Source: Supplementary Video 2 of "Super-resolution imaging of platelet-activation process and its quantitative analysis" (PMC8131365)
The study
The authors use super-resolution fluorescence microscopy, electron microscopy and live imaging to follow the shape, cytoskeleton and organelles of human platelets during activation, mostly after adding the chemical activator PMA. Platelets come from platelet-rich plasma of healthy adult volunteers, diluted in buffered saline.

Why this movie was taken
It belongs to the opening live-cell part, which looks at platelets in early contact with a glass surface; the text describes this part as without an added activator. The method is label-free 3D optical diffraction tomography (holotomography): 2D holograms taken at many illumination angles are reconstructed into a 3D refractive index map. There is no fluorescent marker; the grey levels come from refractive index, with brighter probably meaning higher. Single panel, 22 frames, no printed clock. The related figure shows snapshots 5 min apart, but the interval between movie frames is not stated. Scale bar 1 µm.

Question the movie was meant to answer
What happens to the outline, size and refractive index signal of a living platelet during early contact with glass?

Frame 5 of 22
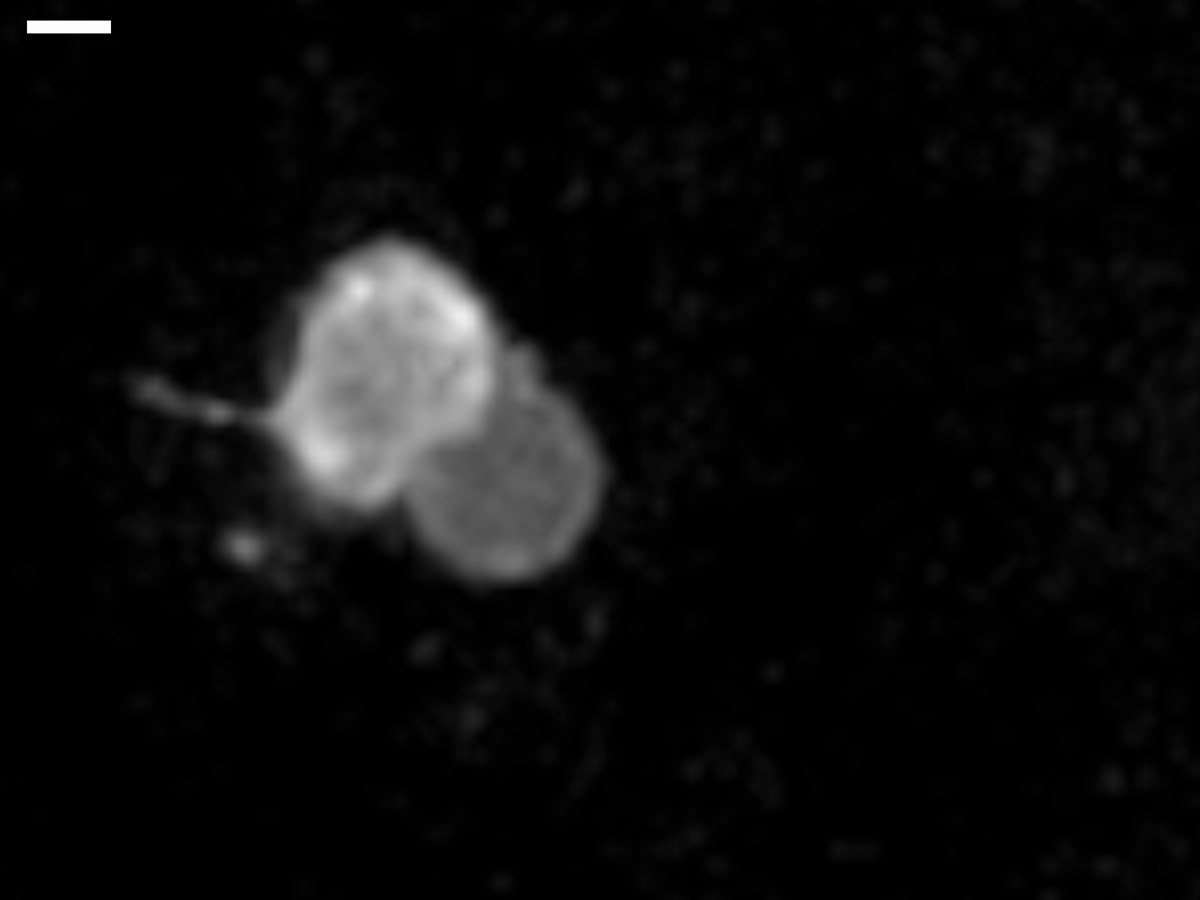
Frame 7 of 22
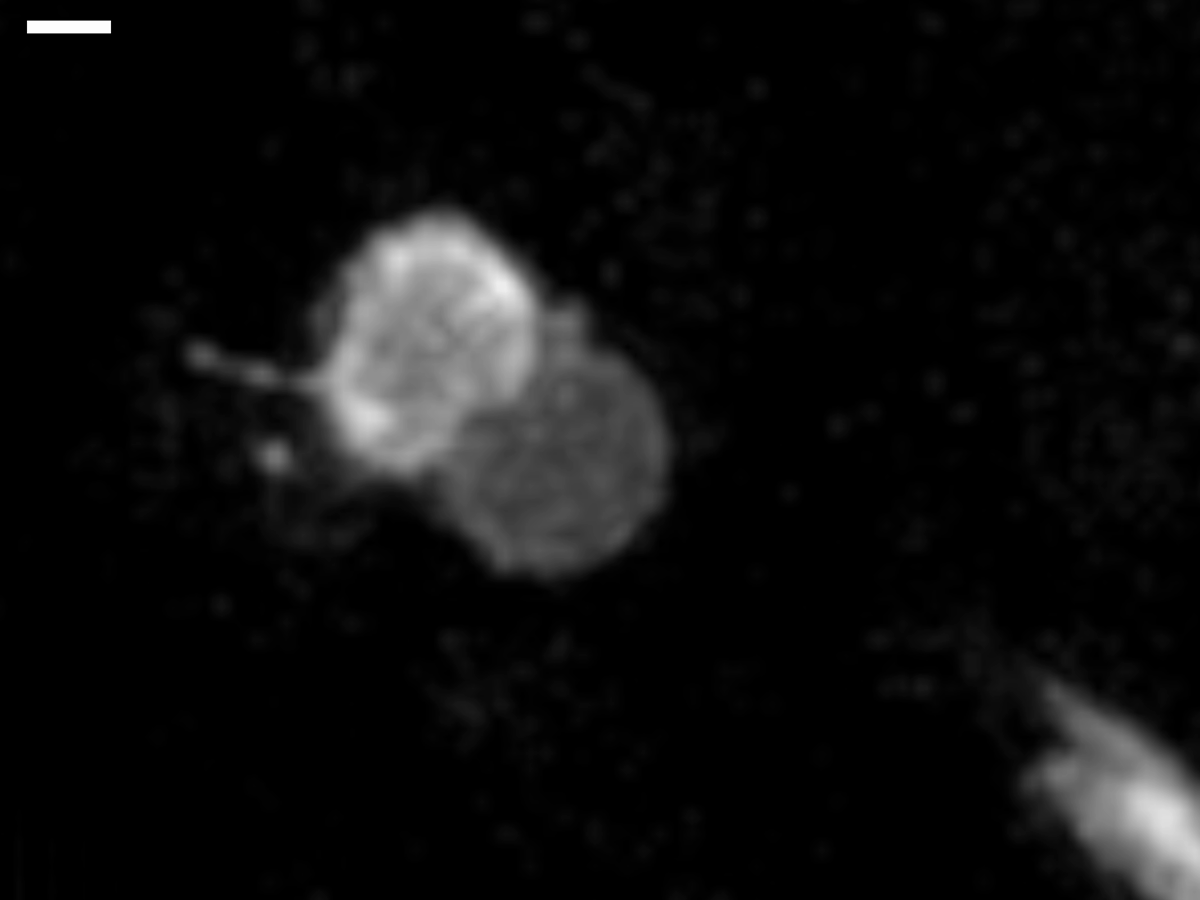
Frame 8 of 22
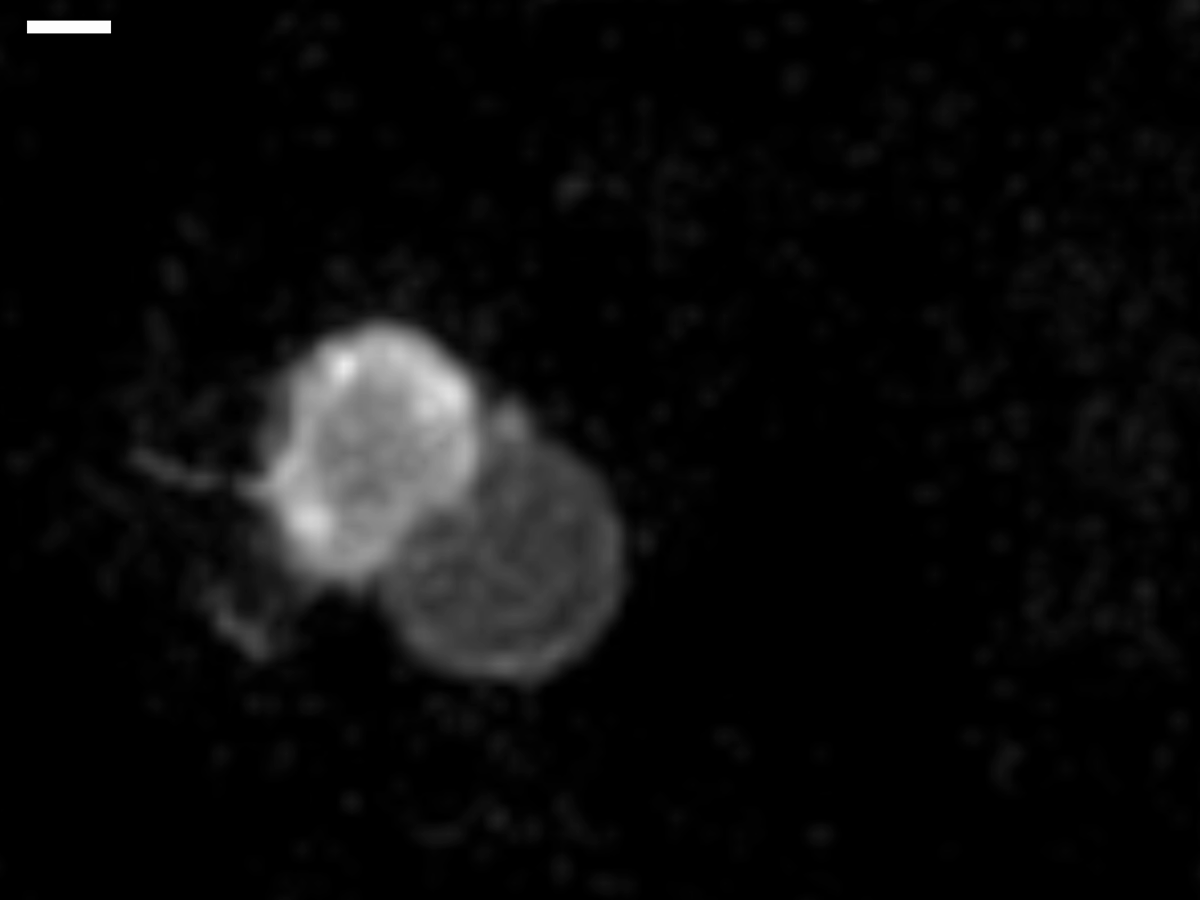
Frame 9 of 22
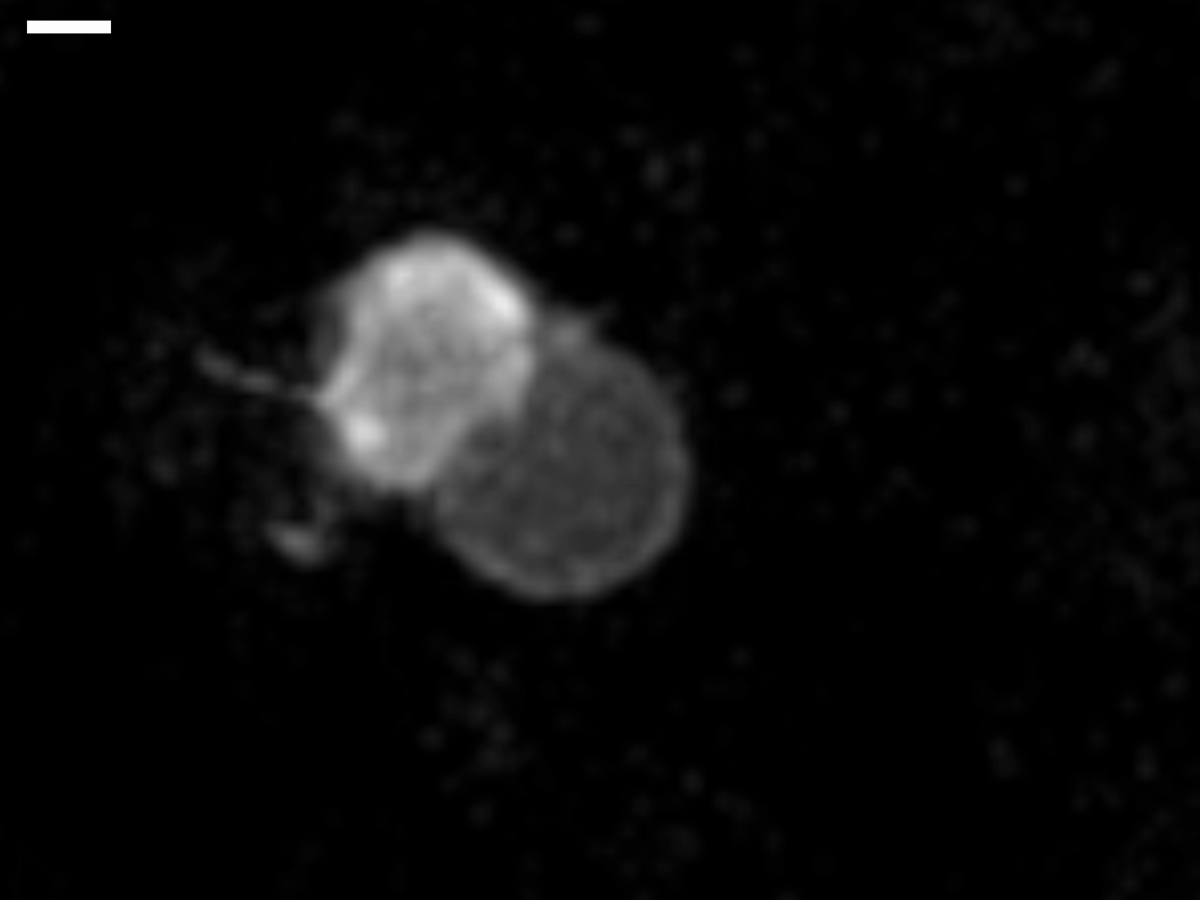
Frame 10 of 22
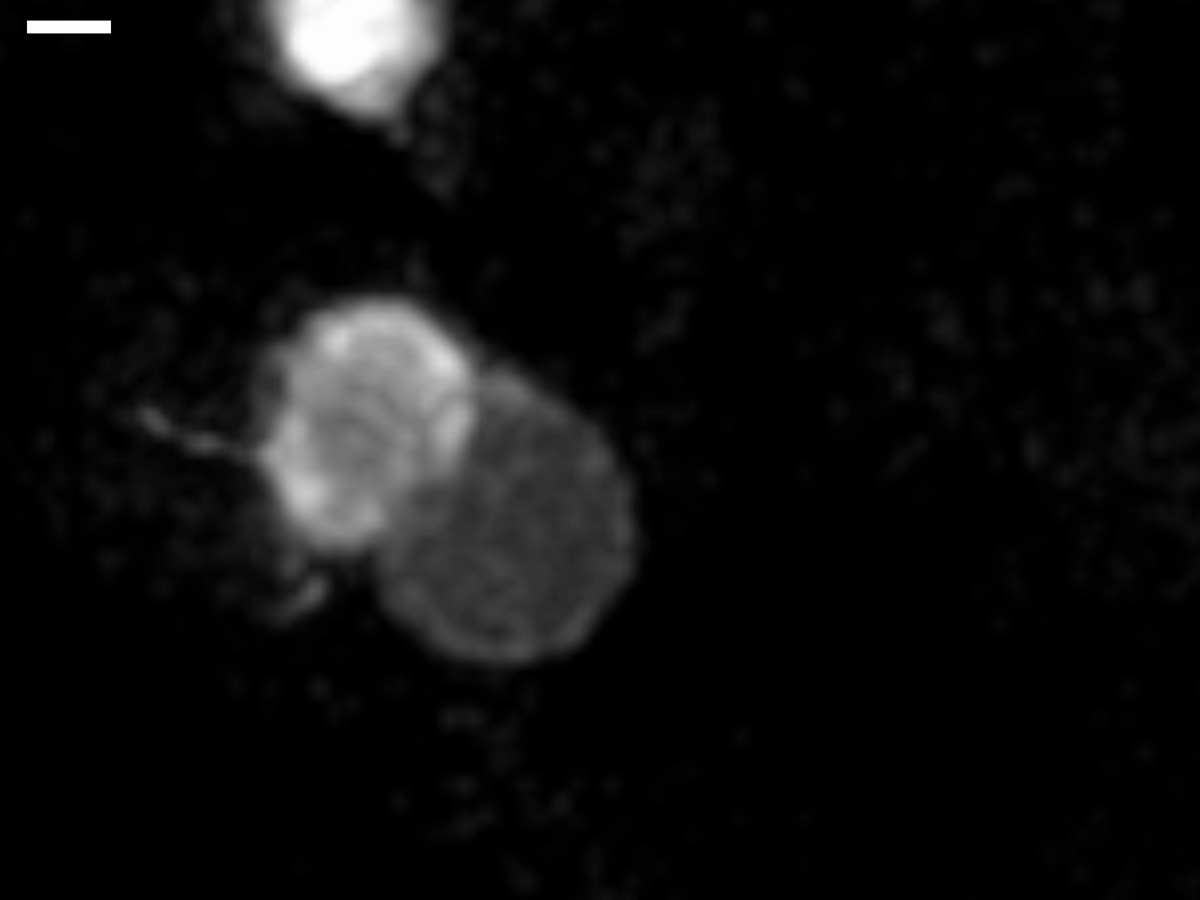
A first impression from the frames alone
The balloon dilutes in step with its projected area, not its spherical volume. Width in the notes rises from 2.5 to 4.9 µm over frames 5-22, so projected area rises about 3.8-fold and spherical volume about 7.5-fold, while interior signal falls about 4-fold. Over frames 7-22 area rises about 2.9-fold, volume about 4.8-fold, and signal falls about 3-fold. Signal times area is therefore nearly constant. One reading is a balloon of roughly fixed height that widens sideways, perhaps along the glass, while its dry mass is conserved and only salt and water enter. The rival reading is a true sphere fed with protein from the dense body. The summary raised only the second. If the first holds, no protein transfer is needed and the estimates of volume and membrane area are too high.

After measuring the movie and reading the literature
Platelet balloon fades as its area grows
In one filmed platelet, a round bubble doubled in width while the signal inside it faded about as fast as its outline area grew; this fits either a flattened bag with fixed contents or a rounder ball that gains material, and the movie cannot tell them apart.

The deciding measurement, balloon height and integrated index from a side view, is not available; what follows concerns one balloon in one cell.

Seen: a platelet touching glass pushes out a round, pale balloon. From frame 5 to 22 its diameter grows from 2.45 to 5.05 µm and its interior grey value falls from 89 to 23. The first reader's arithmetic holds as displayed: signal times projected area stays within 5%, whereas signal times spherical volume more than doubles. The exponent of signal on diameter is -1.95, and -1.90 to -2.03 for other edge criteria.

How firm is it? In Video 1, cells that do not inflate lose 21% and 8% of mean grey value, so the display or the cells drift. Correcting for drift gives -1.8 to -1.5, and the true zero is uncertain by some counts. The match to area may therefore be partly coincidence. A sealed sphere (-3) would need an offset worse than -12 counts or a nonlinear grey scale, and is unlikely.

What does it mean? Geometry is missing. A sealed bag of fixed height gives -1.95 to -2.06 in my simulated tomograph with non-negativity and -2.2 to -2.3 without; spheres show little size bias. Drift-corrected data are shallower than either, which slightly favours a rounder balloon that gains material. Osmotic swelling of adherent platelets raises height, which points the same way by analogy.

I tested whether the dense body supplies that material. Its area falls 21% and its sphere-equivalent content 37% after frames 8-10, which at first seemed to match the balloon's gain. The control speaks against using this: the same proxy falls 22% and 38% in 2 of 2 Video 1 cells. The balance also fails by window (297 lost, 17 gained over frames 16-21), and detrended changes are not anticorrelated (r = 0.08). I withdraw it. The steepening of the exponent also disappears within plausible drift and offset. The source of any added material is untested.

The source paper describes ballooning without numbers; Fig. 1b shows what looks like this cell from above as a thresholded surface, and supplement pages 2 and 19 add no measurement. Salt and water entry as the driver is established, so dilution is expected. New is only the scaling, in one uncalibrated balloon.

Verdict: observation confirmed; interpretation undecided: rounder balloon gaining material about 45%, fixed-height sealed bag about 30%, intermediate shapes about 20%, sealed sphere about 5%.

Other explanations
1. Fixed-height balloon, sealed contents, salt and water entry only (first reader's favoured reading): about 30%. For: displayed signal x area constant to 4.9%; simulation with non-negativity gives -1.95 to -2.06. Against: without non-negativity the same bag gives -2.22 to -2.34; drift-corrected data are shallower, -1.8 to -1.5. The curvature is not evidence against it: it is not robust, and the simulated bag without non-negativity also steepens, its recovered signal falling 0.995 -> 0.839.
2. Intermediate flattened balloon or cap, partial height growth, some entry of material: about 20%. Nothing excludes it.
3. Sealed sphere with an offset or nonlinear grey scale imitating area scaling: about 5%. Needs more than -12 counts if linear; simulation shows no size bias for spheres that makes -3 into -2. A nonlinear display cannot be excluded.
4. Membrane signal or protein entering from the medium: not separable, included in the others. k/D^3 + s/D fits less well (rms 2.7) than k/D^2 + constant (2.2), but both are usable descriptions.

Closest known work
Nearest: PMC6012506 (opened): ballooning of platelets driven by Na+, Cl- and water entry. Same process, and it predicts dilution; differs in collagen stimulus and fluorescence imaging, with no concentration-against-size measure in the passages read. Left as new: only the uncalibrated scaling of interior signal with size in one balloon.
PMC5459805 (opened in part): 4D confocal of ballooning in aggregates on collagen, with balloon and platelet body ('cap'); no content scaling in the part read. PMC6717295 (opened): balloons with absent cytoplasmic contents and lost membrane integrity in electron micrographs from trauma patients; end state, no time course. PMC7526686 (opened): mouse platelets by holotomography with volume, index and dry mass; no ballooning in passages read. PMC11961229 (opened): adherent human platelets swell by height increase after hypotonic shock; not ballooning. PMC3877565 (opened): chloride channels and phosphatidylserine exposure; background.

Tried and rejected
Withdrawn after the control in a check: the closed mass budget (566 lost, 566 gained over frames 8 to 20-22). It was one of many choices: prolate and constant-height dense bodies gave losses of 463 and 503; other thresholds, edges and drifts gave losses 410-729 and gains 377-797. A constant-height dense body conserved the total best (last three to first three frames 0.99, against 0.94 for spheres). Total with a fixed-height balloon falls to 0.74-0.75, but control cells lose as much by the same proxy, so this does not count against fixed height. Also withdrawn: steepening exponent as evidence for early feeding.
Other: circle fit to the whole cell outline failed; automatic seeding crashed; frame 4 failed. Offset and drift scans. Tomography simulation used apertures I assumed (1.05 illumination, 1.2 detection), a linear model and ellipsoids. Height could not be inferred from Fig. 1b. Nine literature searches.

